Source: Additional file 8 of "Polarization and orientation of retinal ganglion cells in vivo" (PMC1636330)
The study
The authors use time-lapse confocal (4D) microscopy in live zebrafish embryos to follow how newborn retinal ganglion cells (RGCs) become polarized and form their processes, in normal retinas and in mutants where the polarity of the retinal neuroepithelium is disrupted.

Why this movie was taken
It belongs to the part on nagie oko (nok) mutants, in which some RGCs lie in abnormal (ectopic) positions near the apical, outer surface of the retina. The embryo is a nok mutant carrying ath5:gap-gfp, a membrane-targeted GFP expressed in RGCs and their precursors (shown in grey). Single panel: apical is up (dashed line at the start), basal is down. The first frame labels one ectopic RGC (arrow) and two of its processes (arrowheads; "apical process" and "basal process" are the authors' labels, in quotation marks). The clock runs from 0 to 5 h 10 min, about 10 min per frame. Scale bar 15 µm. The caption gives 48 hpf at the start; a figure apparently showing the same cell says 32 hpf.

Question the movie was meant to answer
How do the shape and the processes of an ectopic RGC change over time, and how are they oriented in the retina?

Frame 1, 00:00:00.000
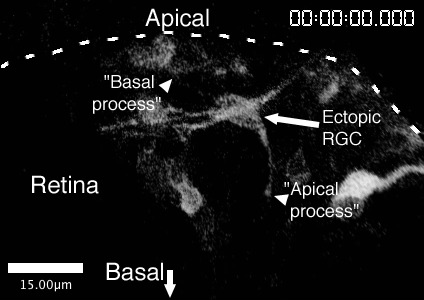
The retinal neuroepithelium gives newborn RGCs their geometry. In wild-type zebrafish, a cell that has just left its final division near the apical surface moves its soma basally, withdraws its apical process and sends an axon straight from its basal side, without a prolonged multipolar phase (PMC3087191); dendrites form on the opposite side. The nok gene encodes a Pals1-family scaffold of the apical Crumbs complex, and its loss disrupts junctions and apicobasal order. The movie asks whether an RGC stranded in this disordered tissue can still polarize, and which way.

Membrane-targeted GFP from the ath5 promoter outlines one such cell, its soma roughly 15 µm below the apical surface rather than in a basal ganglion cell layer. It already looks multipolar: branched neurites run tangentially to one side, a process climbs obliquely toward the apical surface, and another descends about 14 µm. This descending process carries the authors' "apical process" label, so the cell's axis appears tilted or inverted relative to the tissue; the "basal process" arrowhead marks a very faint neurite leading from the soma to the apical cells. A still frame cannot show which process is an axon. A brighter neighbour keeps a thick process running obliquely toward the apical side and a shorter, broader one on its basal side, a bipolar form that resembles a translocating cell as much as one growing an axon. Other expressing cells lie scattered at several depths.

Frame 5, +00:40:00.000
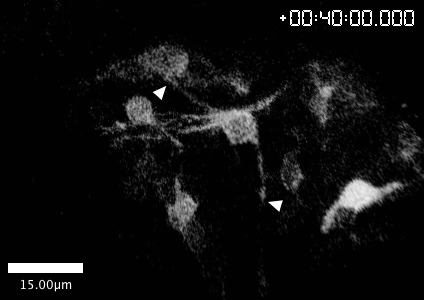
The ectopic RGC keeps its multipolar layout while its soma rounds up and its descending process shortens. The cell body goes from spindle-shaped to compact and sits about 3 µm more basally. Neighbouring cells shift about 2 µm the same way, so most of this is tissue drift. The descending process drops from about 14 to 11 µm, partly because the soma edge bulges toward a tip that barely advances. Membrane and cytoskeleton are probably being drawn back into the cell body, as in wild-type apical-process withdrawal, but a faint strand deeper along the same line leaves the true tip uncertain.

The "basal process", a thin neurite running obliquely from the soma toward the apical surface, is now clearly visible. With the "apical process" pointing basally, the cell's axis looks inverted, although tangential neurites persist. The other apically directed process loses its distal part, through retraction or by leaving the imaged volume.

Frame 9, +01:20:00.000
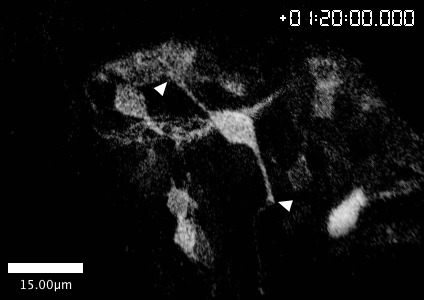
The ectopic RGC now holds its descending "apical process" rather than continuing to shorten it. The process stays near 12 µm, ends in a small swelling and thickens where the soma tapers into it, which weakens my retraction reading. A very faint thread continues basally near this end, so the process may extend beyond the visible tip. The opposite "basal process" becomes a continuous, straight strand to the apical cells, although the whole cell also brightens, so better labelling or focus may contribute. The tangential neurites shift from long parallel strands to a curved plexus. A nearby cell, round until 01:00, now elongates and sends a process into it, so some branches may not be this RGC's.

The bright neighbour's soma advances about 4 µm into its basal process. That process lengthens briefly at 00:50 and is then filled by the soma, while the once thick process on the apical side is left as a thin, fading trail. This is the behaviour of a cell moving its soma into a leading process, rather than of one growing an axon. Another basal cell elongates and pinches into two lobes; without visible rounding, division remains uncertain.

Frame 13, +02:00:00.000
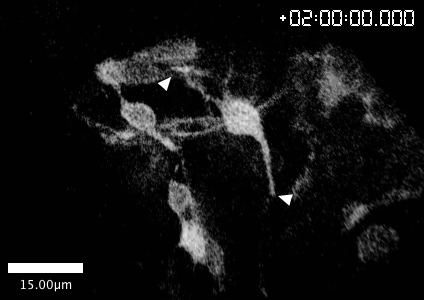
The ectopic RGC holds its inverted axis while remodelling its apical side. Its descending "apical process" stays about 12 µm long as soma and tip shift together, roughly 2 µm apically, so it is neither growing nor retracting. Its base has widened and its end swelling has shrunk to a tapered tip, probably through a redistribution of membrane and cytoskeleton. On the apical side, the second oblique process thins step by step as the soma rounds. The "basal process" loses its straight outline, becoming irregular and forked near the apical cells, and fine new filaments rise from the soma at 01:50, of which one is still visible at 02:00. This looks like exploratory neurite behaviour, but does not identify an axon.

The neighbour beside the plexus moves its soma about 3 µm basally, trailing a thin apical process behind a thick, blunt leading one. Directed somal translocation is thus still possible in this disordered retina. The bright neighbour narrows and fades, probably leaving the imaged volume.

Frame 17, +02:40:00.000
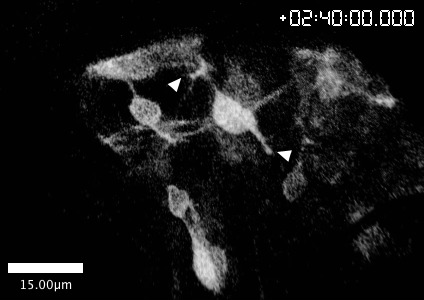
The ectopic RGC now withdraws its "apical process", the one pointing basally. After barely changing for over an hour, the process halves from about 12 to 6 µm, its tip retreating slowly at first and then about 2.5 µm per 10 min while the soma shifts only 1–2 µm. This is true retraction, after a long pause. The process stays continuous, with a small terminal swelling, which suggests loss of tip anchorage and probably actomyosin-driven pulling rather than breakage. The faint strand deeper along the same line stays where it was, so it is either another cell's process or a remnant left behind, not part of the withdrawing shaft. Wild-type RGCs also withdraw their apical process, but this one retracts toward the apical surface.

The soma elongates toward the opposite "basal process", whose end gathers into a bright, forked, growth-cone-like expansion beside the apical cells, although growth along that surface is not yet visible. Dim cells come into view directly apical and basal to the RGC, so signal touching its soma is no longer all its own. The tangential neurites fade, whereas the other oblique process becomes distinct again, so its thinning was not lasting withdrawal.

The bright basal cell moves about 5 µm further basally, drawing out a thin link to the upper lobe.

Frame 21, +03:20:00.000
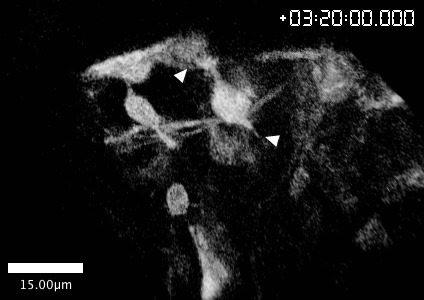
The ectopic RGC almost completes withdrawal of its basally pointing "apical process" and gathers its body toward the opposite pole. The process shrinks from about 6 to 3 µm. Its swollen end draws back first, leaving a fine thread at 03:00, probably a retraction fibre still attached to its surroundings. The soma rounds and shifts about 2 µm apically, and the "basal process" becomes a short, thick neck. Its forked end probes sideways with short filaments that vanish by 03:20, so no lasting axon is yet evident.

The tangential neurites reappear as taut strands, so their earlier fading was not loss. They meet the RGC beside a dim cell just basal to it, leaving their owner uncertain.

Elsewhere, another neuron probably extends an axon: a process along the apical surface lengthens toward the RGC by about 8 µm in 40 min. The neighbour's soma stops translocating and elongates. The basal cells' link disappears by 03:20, through separation or leaving the imaged volume.

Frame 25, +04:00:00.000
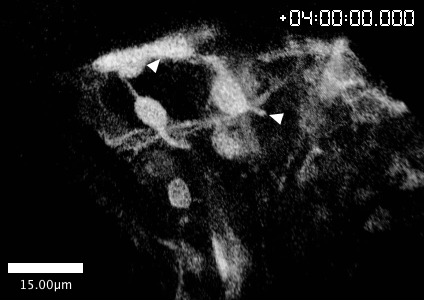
The ectopic RGC appears to be growing its "basal process" along the apical surface, making it the best axon candidate so far. The neck on the soma bends where it meets the apical cells and joins a continuous band there. The tip merges with these labelled cells, so I rely on the authors' arrowhead: it barely moves until 03:40, then advances about 2.5 µm per 10 min. Wild-type RGC axons grow along the basal surface, so here the local substrate or cell contacts probably steer growth. The soma elongates and shifts about 2 µm apically.

The opposite "apical process" shrinks to a blunt stub by 03:30, then becomes a thin process of about 4 µm, now pointing more tangentially. I had expected withdrawal to finish; instead a short neurite, perhaps dendritic, seems to emerge from that pole.

The neighbour's soma resumes translocating, jumping about 2.5 µm basally by 03:40 and stretching its trailing apical process, so its earlier stop was a pause.

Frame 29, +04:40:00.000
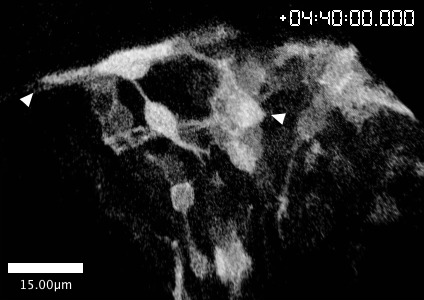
The ectopic RGC's "basal process" now behaves like an axon, running tangentially along the apical surface. Its marked tip hardly moves until 04:10, then emerges at the far edge of the labelled apical cells. That 15 µm jump probably reflects a tip hidden among them, but from 04:20 the free end gains about 10 µm in 20 min, fast, persistent growth consistent with a growth cone. An apical cell could own this segment; I rely on the authors' arrowhead.

The brightest part of the soma shifts about 3 µm basally and nearly as far sideways, stretching the neck toward the apical cells, while the tissue as a whole drifts mainly sideways by under 1 µm. The stub at the opposite pole persists until 04:20 and disappears as the soma advances to its nearly stationary tip, so the dendritic neurite I suggested did not persist. The cell just basal moves much the same way, so passive displacement is possible.

The translocating neighbour's leading process lengthens and forks, as if exploring. Another process, swollen near its end, extends basally, so tangential growth is not universal here. The upper of the two basal cells now has a thin process descending to a smaller cell beside the bright one. This is not the earlier link, which ran to the bright cell, so it says nothing about whether those two have separated.

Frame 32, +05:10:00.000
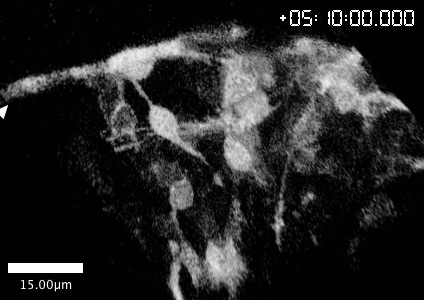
The ectopic RGC's marked "basal process" continues its axon-like growth along the apical surface. It gains about 5 µm by 05:00, more slowly than before, and reaches the edge of the field at 05:10, so total growth is at least 7–8 µm. Its broad distal swelling runs ahead on a thinner shaft that has thickened by 05:10, which suggests membrane being supplied to a growth cone, and its course close to the surface suggests guidance by a surface-associated substrate or contacts.

The opposite pole lacks a lasting "apical process", although a 2–3 µm filament appears there at 05:10, too late to judge. The labelled mass now resolves into a bright body and a second body apical to it, so the neck I assigned to the RGC may partly belong to that cell.

The translocating neighbour stays nearly still while its leading fork resolves into one tapered tip. A dim soma with its own thin apical process now lies among the far tangential branches and may own some of them. The tangential strands still run on to the border between the RGC and the cell basal to it, so the RGC may keep neurites of its own there. The other basal-directed process advances about 3 µm: in this retina, process direction varies between cells.

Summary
In wild-type retina, newborn RGCs withdraw an apical process and grow an axon from the basal side. In this nok mutant, the membrane-GFP-labelled ectopic RGC appears to follow a similar sequence on an inverted, tilted axis. It starts multipolar, with its "apical process" pointing basally and its "basal process" climbing toward the apical surface. The "apical process" shortens a little by 00:40 and holds near 12 µm until about 02:00. It then retracts to 6 µm by 02:40 and a blunt stub by 03:30; later short neurites there do not last or appear too late to judge. Meanwhile the soma gathers toward the opposite pole, whose forked tip probes beside apical cells at 02:40–03:20. The marked "basal process" advances along the apical surface from 03:40, extends freely from 04:20 and reaches the field edge at 05:10. A likely guide, known from other work, is the pigment epithelium's laminin-bearing basal lamina, Bruch's membrane: nok RGCs that contact it polarize upside-down (PMC3087191). This movie does not label it. A neighbour translocates its soma basally in steps, so directed movement persists in this tissue.

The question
The ectopic RGC withdraws its basally pointing "apical process" (02:10–03:30) and appears to extend an axon-like "basal process" first apically, then tangentially along the apical surface (03:40–05:10). Its process sequence therefore resembles normal polarization, but its orientation is roughly inverted. The movie answers partly. Retraction is clear. Axon growth is less certain, because the process merges with labelled apical cells, so its ownership rests on the authors' arrowheads, and no axon marker is present. How far the cell loses its multipolar form is also open: tangential strands still reach its border at the end, and their owner is uncertain. The paper's wild-type movie (Additional file 2) shows the same two events in the normal orientation, but one mutant cell cannot show how typical inversion is or what sets it.

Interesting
1. Retraction precedes outgrowth: the "apical process" is almost gone before the opposite tip clearly advances at 03:40. In the wild-type movie, one RGC likewise has its axon tip marked only once its apical process is nearly gone, while a second still has a short apical process, so the order may not be strict. Withdrawal may release membrane or polarity factors for the axon. Confidence is low, since the tip was hidden earlier. Single-cell labelling, with laser cutting of the process, would test whether early loss hastens outgrowth.

2. The translocating neighbour keeps a thin apical process while its soma moves basally in bursts and pauses, and its leading process forks, then resolves to one tip (04:40–05:10). Residual local cues may direct it despite disrupted polarity. Movement is fairly certain, its cause unknown. Imaging centrosomes and myosin, with acute inhibition, could identify the motor.

3. One process runs along the apical surface while another, swollen near its end, grows basally (04:40–05:10). Contact with laminin may decide: cells touching Bruch's membrane would follow it and others would not. Confidence is moderate for the difference, low for the cause. Laminin staining, and mosaic transplants between wild-type and nok embryos, could separate environment from cell-intrinsic effects.

